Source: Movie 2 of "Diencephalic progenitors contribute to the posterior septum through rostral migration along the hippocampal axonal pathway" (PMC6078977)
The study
The authors ask where neurons of the posterior septum (triangular septal nucleus and bed nuclei of the anterior commissure) come from in the mouse, using marker expression, in utero electroporation and cultured forebrain slices. The thalamic eminence, a transient structure at the rostral end of the embryonic diencephalon, is the candidate source tested here.

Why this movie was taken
To watch labelled cells directly in living tissue. The thalamic eminence region of E12.5 ICR mouse embryos was electroporated with pCX-EGFP, so electroporated cells and their descendants are green; nearby diencephalic cells can also be labelled. Sagittal forebrain slices (350 µm) were cut at E17.5, cultured, and imaged in the septal area by confocal microscopy: four optical sections 15 µm apart, every 15 min for 6 h. Single green-channel panel with black side bars; no clock, scale bar or orientation label in the frames seen. The file appears to be the second of two similar movies, and some frames are repeats.

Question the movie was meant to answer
What do individual GFP-positive cells in the septal area do over 6 h, in position and in shape?

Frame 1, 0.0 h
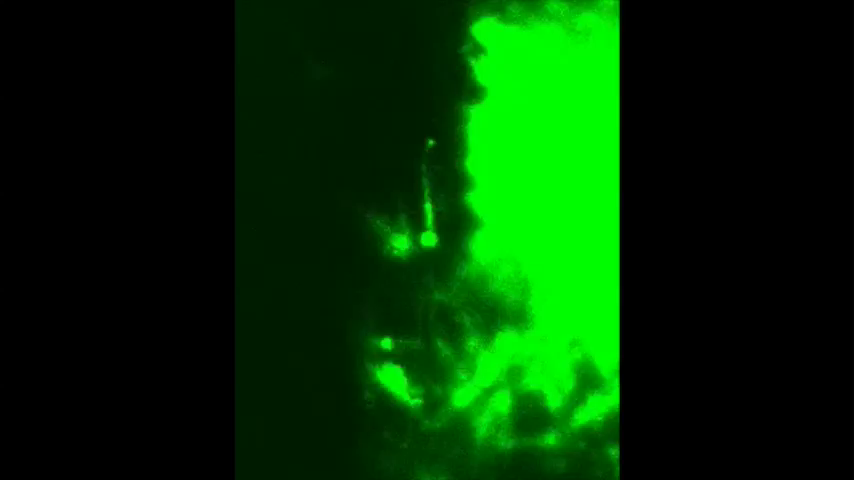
Young neurons born in or near the thalamic eminence are being tested as a source of the posterior septum. Cells there took up pCX-EGFP at E12.5, and five days later the EGFP fills the cytoplasm of those cells and their descendants, revealing whole-cell shape but not identity; neighbouring diencephalic cells may be labelled too. In other migrating neurons, a leading process explores ahead, its tip adhering and steering, while microtubules and actomyosin bring the nucleus forward in steps. The movie can show whether cells in the septal area still do this at E17.5.

At the start, a densely labelled cell population saturates the signal, so its members cannot be followed, but a few cells lie separately beside it. The clearest is strongly polarized: a compact, round soma extends one long, unbranched process, thick near the soma, thinning distally and ending in a small swelling, probably a growth cone. This suits a migrating neuron, though a stationary cell growing an axon could look similar. Its neighbour has fainter, splayed processes; farther along the border, a small soma bears a thin process near a larger, elongated labelled body. One frame shows polarity, not movement: displacement of the somata will be the test.

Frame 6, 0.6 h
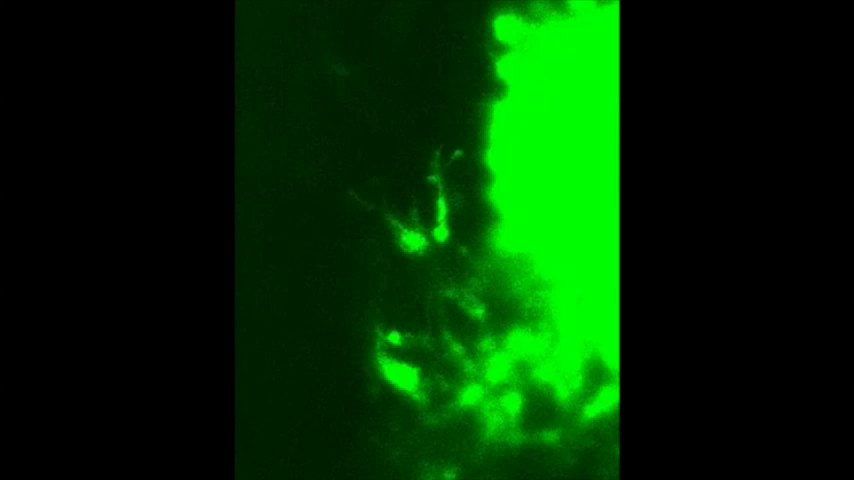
The separate polarized cell is remodelling its leading process more than it is moving its soma. The single process first develops small swellings along its length while its tip bends toward the dense population. It then forks: one thin branch continues straight, another carries the terminal swelling sideways, and a short bud projects below the fork. The process has not lengthened overall, and the swollen tip now lies closer to the soma. In migrating interneurons, such branching samples alternative directions through local actin protrusion before one branch is stabilized; that is probable here, though the branch could have been present out of focus.

The thick proximal segment has become a spindle-shaped dilation just ahead of the soma, possibly cytoplasm and organelles gathering before nuclear movement. The neighbour's process is clearer and traceable farther, but focus may contribute. Because the whole slice drifted and deformed, the polarized soma's slight advance relative to its neighbour is not yet convincing migration.

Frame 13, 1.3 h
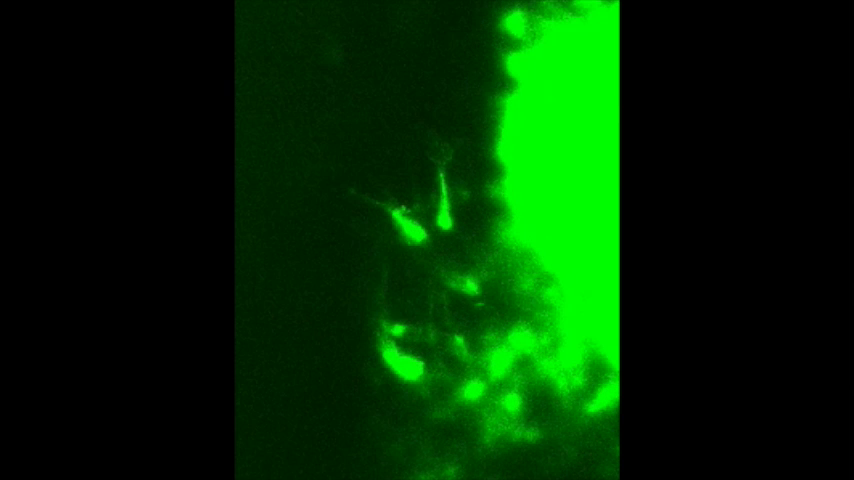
The two polarized neurons are now reshaping their cell bodies as well as their processes. In the first, the dilation ahead of the soma merges with it by about 0.8 h, leaving a teardrop that tapers smoothly into the process. The branch aimed at the dense population makes a last reach: at 1.1 h a new bead sits near the fork and a very faint tip lies about one soma diameter farther out than before. By 1.3 h the branch, like the side bud, is gone, and the process ends in a faint, splayed tuft, probably a spread growth cone testing new directions. Loss after extension suggests a sampled direction given up, though a focus shift could mimic it.

The neighbour thickens just ahead of its soma, then elongates into a solid spindle; its distal tip hardly moves. Cytoplasm, and perhaps the nucleus, is probably entering the leading process, but the rear has not clearly followed.

The dimmer cell behind them advances roughly twice as far as either neuron or the large body nearby, leaving a small labelled spot behind it. This is the best sign yet of a cell body moving beyond slice drift, although uneven tissue deformation remains possible.

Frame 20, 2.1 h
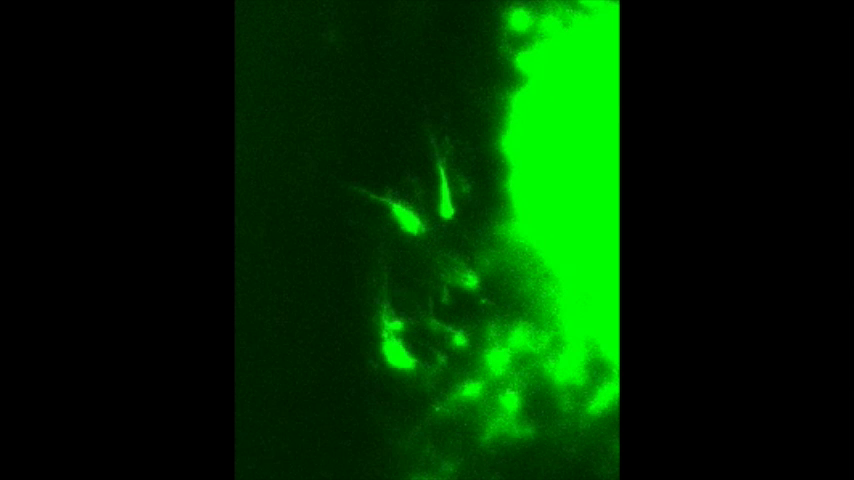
The large labelled cell below the two polarized neurons now gives the clearest evidence of soma movement. Its rear draws in and its body shortens while it advances toward the small soma ahead, narrowing the gap between them; the rear gains about 15 units for every 4 gained by the small soma, so shared drift alone would not do this. Actomyosin contraction at the rear, as in other migrating neurons, probably helps. A thin process running forward past the small soma thickens just in front of the large cell, so it is probably this cell's leading process.

The first neuron does not clearly outrun its neighbour in this interval: both somata advance by about two-thirds of a soma diameter. The labelled clump farther back hardly moves, so the tissue is stretching unevenly or both cells creep. The first neuron's spread tip resolves into two faint, diverging branches, still probing. The neighbour sprouts several fine side filaments near the base of its process, which are no longer visible by 2.1 h, while the main process brightens, suggesting that one direction is being favoured, though focus may contribute.

The dim cell no longer outpaces its neighbours, consistent with a pause or with its earlier shift being tissue deformation. A small cell farther back now shows a process pointing forward.

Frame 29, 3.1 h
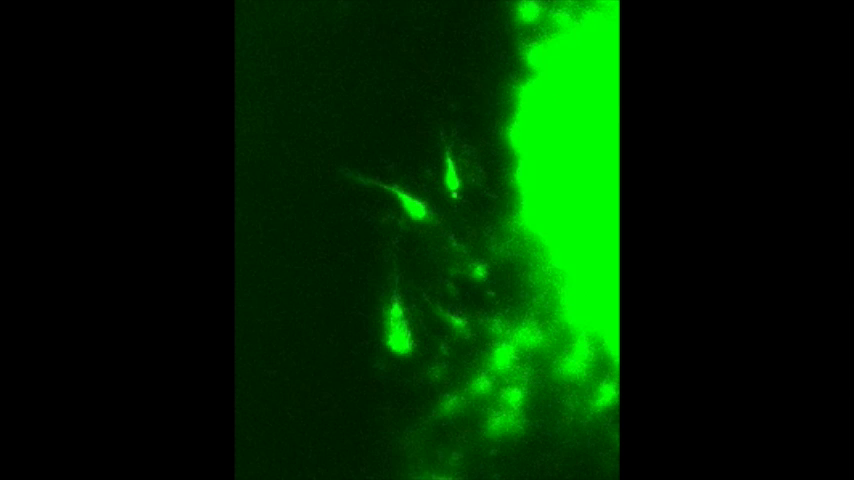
The first polarized neuron now makes the clearest nuclear-step-like movement so far. By 2.3 h the widest part of its body, probably the nucleus, has shifted forward, turning the teardrop into a spindle, and the rear moves up with it. By 2.6 h the soma has gained about one soma diameter on its neighbour; then it only keeps pace until 3.1 h, a step followed by a pause. Migrating cortical interneurons also send a cytoplasmic swelling ahead and then move the cell body into it (PMC7642122). The rear tapers into a short tail, and by 3.1 h a small bead sits just behind the soma. The leading process shortens meanwhile, which drift alone would not produce. Rear actomyosin contraction, with microtubules pulling from ahead, is the likely mechanism; the bead is probably the last of the trailing cytoplasm.

The neighbour is in a different phase: its process lengthens and thickens while its soma gains little beyond drift.

The large body and the "small soma" ahead become one smooth teardrop with a thin leading process, so the latter was more likely this cell's own front swelling, though two overlapping cells remain possible. The small cell farther back elongates and advances modestly, while the dim cell only drifts, so these cells move asynchronously.

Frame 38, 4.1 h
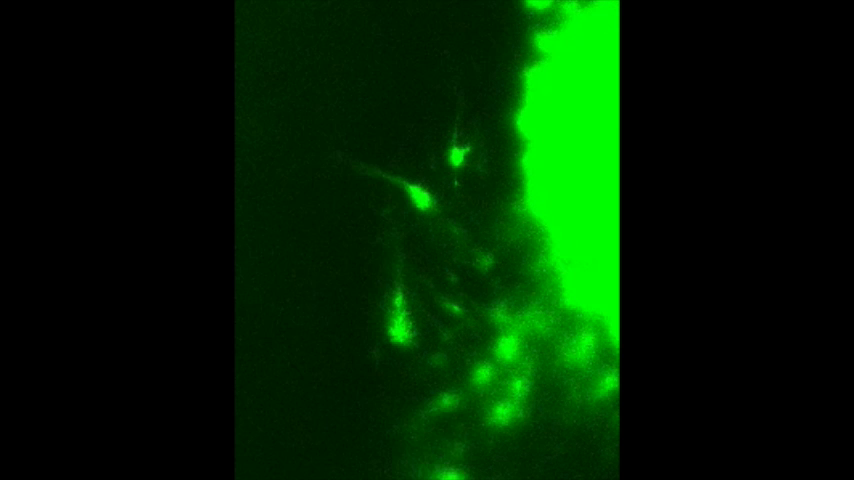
The first neuron completes a further soma advance, this time with a marker for how far it went. The bead behind it moves only as far as the surrounding tissue, while the soma pulls ahead and the gap nearly doubles, mostly after 3.4 h. By 4.1 h a very faint labelled thread joins soma to bead and continues behind it, so the bead is probably a swelling on a trailing process that the advancing cell is drawing out, and the soma movement is real. As the soma advances, its spindle shortens into a compact, rounded body, as expected if the nucleus has moved into the proximal leading process and the rear has contracted.

Fine spikes on the front flank of the soma at 3.3-3.6 h become a short, persistent bud by 3.8 h, while the main process ahead is a fine thread reaching farther forward. The cell may be starting a new branch, sampling another direction between steps.

The neighbour's soma becomes more compact but only drifts with the tissue, and its process reaches its farthest at about 3.6-3.9 h before its tip dims. The large cell again shows a distinct front swelling, so one cell versus two overlapping cells is still unresolved. The dim and small cells fade, probably leaving the focal planes.

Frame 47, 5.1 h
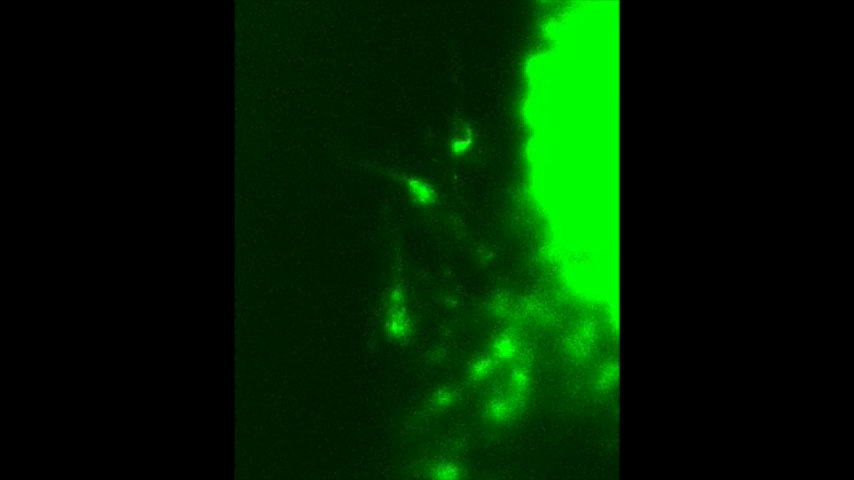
The first neuron is turning its side bud into a substantial branch and shifting its body toward it. The bud lengthens and curves forward by 4.7-4.8 h. Between 4.8 and 5.1 h the soma's rear draws in and its bulk moves toward the branch base, turning the rounded body into a cup. The original leading process fades, so the cell is probably favouring the new branch, with actin extending it and rear contraction pushing cytoplasm in. Loss of focus could also hide the old process. The bead again only drifts, and the widening gap confirms a small further advance, sideways as well as forward. The dim space inside the curve may be an unlabelled cell the branch bends around, or a vacuole.

The neighbour drifts without progress and its process becomes fainter. The large cell separates more clearly into a front swelling and a rear body that does not close the gap, again leaving one or two cells possible. General dimming suggests bleaching or focus change.

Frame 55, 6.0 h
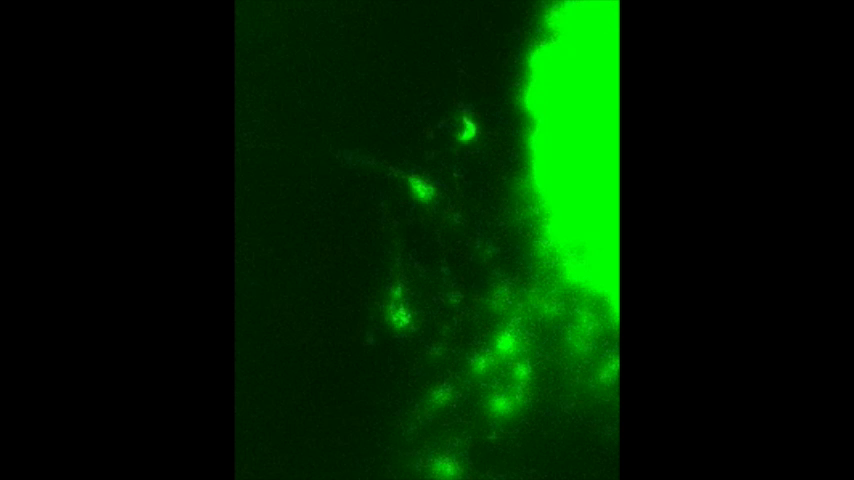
The first neuron moves its body around the curve of its new branch, mostly in one late step. For most of the interval its bulk stays at the base of the cup and creeps forward by less than half a soma diameter; within the last 15-minute imaging step, ending at 6.0 h, the base empties and the soma becomes a compact crescent lying forward and to the side, a shift of more than half a soma diameter. The bead behind it, like the neighbour, shows only slight tissue drift, and a faint thread still runs from it toward the soma, so this is real translocation. A slow phase followed by a quick one suits contraction behind cytoplasm, and possibly the nucleus, already poised at the branch, though only one image records the quick phase. The crescent still hugs the dim space, consistent with bending around an unlabelled cell, though a vacuole or a stressed, rounding cell is possible.

The original process reappears with a distal spot at 5.4 h, so its earlier fading was partly focus. By 5.6 h its brightest part lies just ahead of the soma, as if withdrawn, and by 6.0 h neither it nor a long branch is visible.

The large cell's rear draws in beyond drift and narrows the gap to the front swelling, favouring one cell moving, without proving it. The neighbour stays put.

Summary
Neurons descended from cells electroporated at E12.5, some probably from the thalamic eminence, still remodel and move in the septal slice five days later. A leading process explores, then the soma moves into it in steps; actomyosin and microtubules drive this in other migrating neurons and probably do here. At 0 h the first neuron had a round soma and a long process. Its tip forked and splayed by 0.6-1.3 h, as its body became a teardrop. From about 2.3 h its soma advanced as the process shortened, leaving a bead on a thin trailing thread, and was compact again by 4.1 h. A side bud, present from 3.8 h, grew into a curved branch, and the cell body followed it, ending as a crescent at 6.0 h. The neighbour became a spindle and lengthened its process until about 3.8 h, but mostly drifted. The large cell shortened from the rear at about 2 h and again late, perhaps moving. Slice drift was sideways mainly in the first hour and forward for about four hours, and it was uneven, so movement relative to neighbours is the fair measure.

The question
Partly answered. One GFP-positive neuron clearly migrates: between 3.1 and 6.0 h its soma-to-bead gap roughly triples while the bead only drifts, and over 6 h it gains about three soma diameters on its neighbour. The gain is stepwise: little net change at 0.8-2.1 h, about one diameter by 2.6 h, a pause to about 3.3 h, nearly another by 4.1 h, slower progress, then a last quick shift before 6.0 h. Its shape cycles from round to teardrop, spindle, compact and crescent (0, 1.3, 3.1, 4.1, 6.0 h), with process branching and shortening. The neighbour changes shape and, after 3.1 h, moves no farther than the bead; the large cell's movement is only probable. The movie does not establish origin in the thalamic eminence, neuronal identity, anatomical direction or final destination, and the dense population cannot be resolved. Few cells, drift, dimming, focus changes and 15-minute sampling limit generalization.

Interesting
1. The first neuron changes route by building a side branch from its soma and moving into it (3.8-6.0 h). It may be steering around an unlabelled cell. In fixed E17.5 septum, leading processes of labelled cells run parallel to fornix axons (PMC7239880), so fibres could also guide the turn. The shape change is clear, the obstacle and fibres are guesses, and a vacuole or stress is possible. Label nuclei or membranes and fornix axons, add a viability dye, and image longer.

2. The neuron leaves a bead behind its soma that stays with the tissue (3.1-6.0 h), and a very faint thread joins it to the soma and continues behind it from about 4.1 h. It is therefore probably a swelling on a trailing process rather than shed cytoplasm; whether that process is a future axon is unknown. Membrane-targeted GFP with an axonal marker, imaged at finer z-steps, would test this.

3. The neighbour keeps a long process pointing away from the first neuron's path while its soma stays put. It may be pausing, settling or growing an axon. The uncoupling is moderately certain, the cause unknown. Track it for 24 h with nuclear and centrosome labels, then stain for axonal and septal markers.

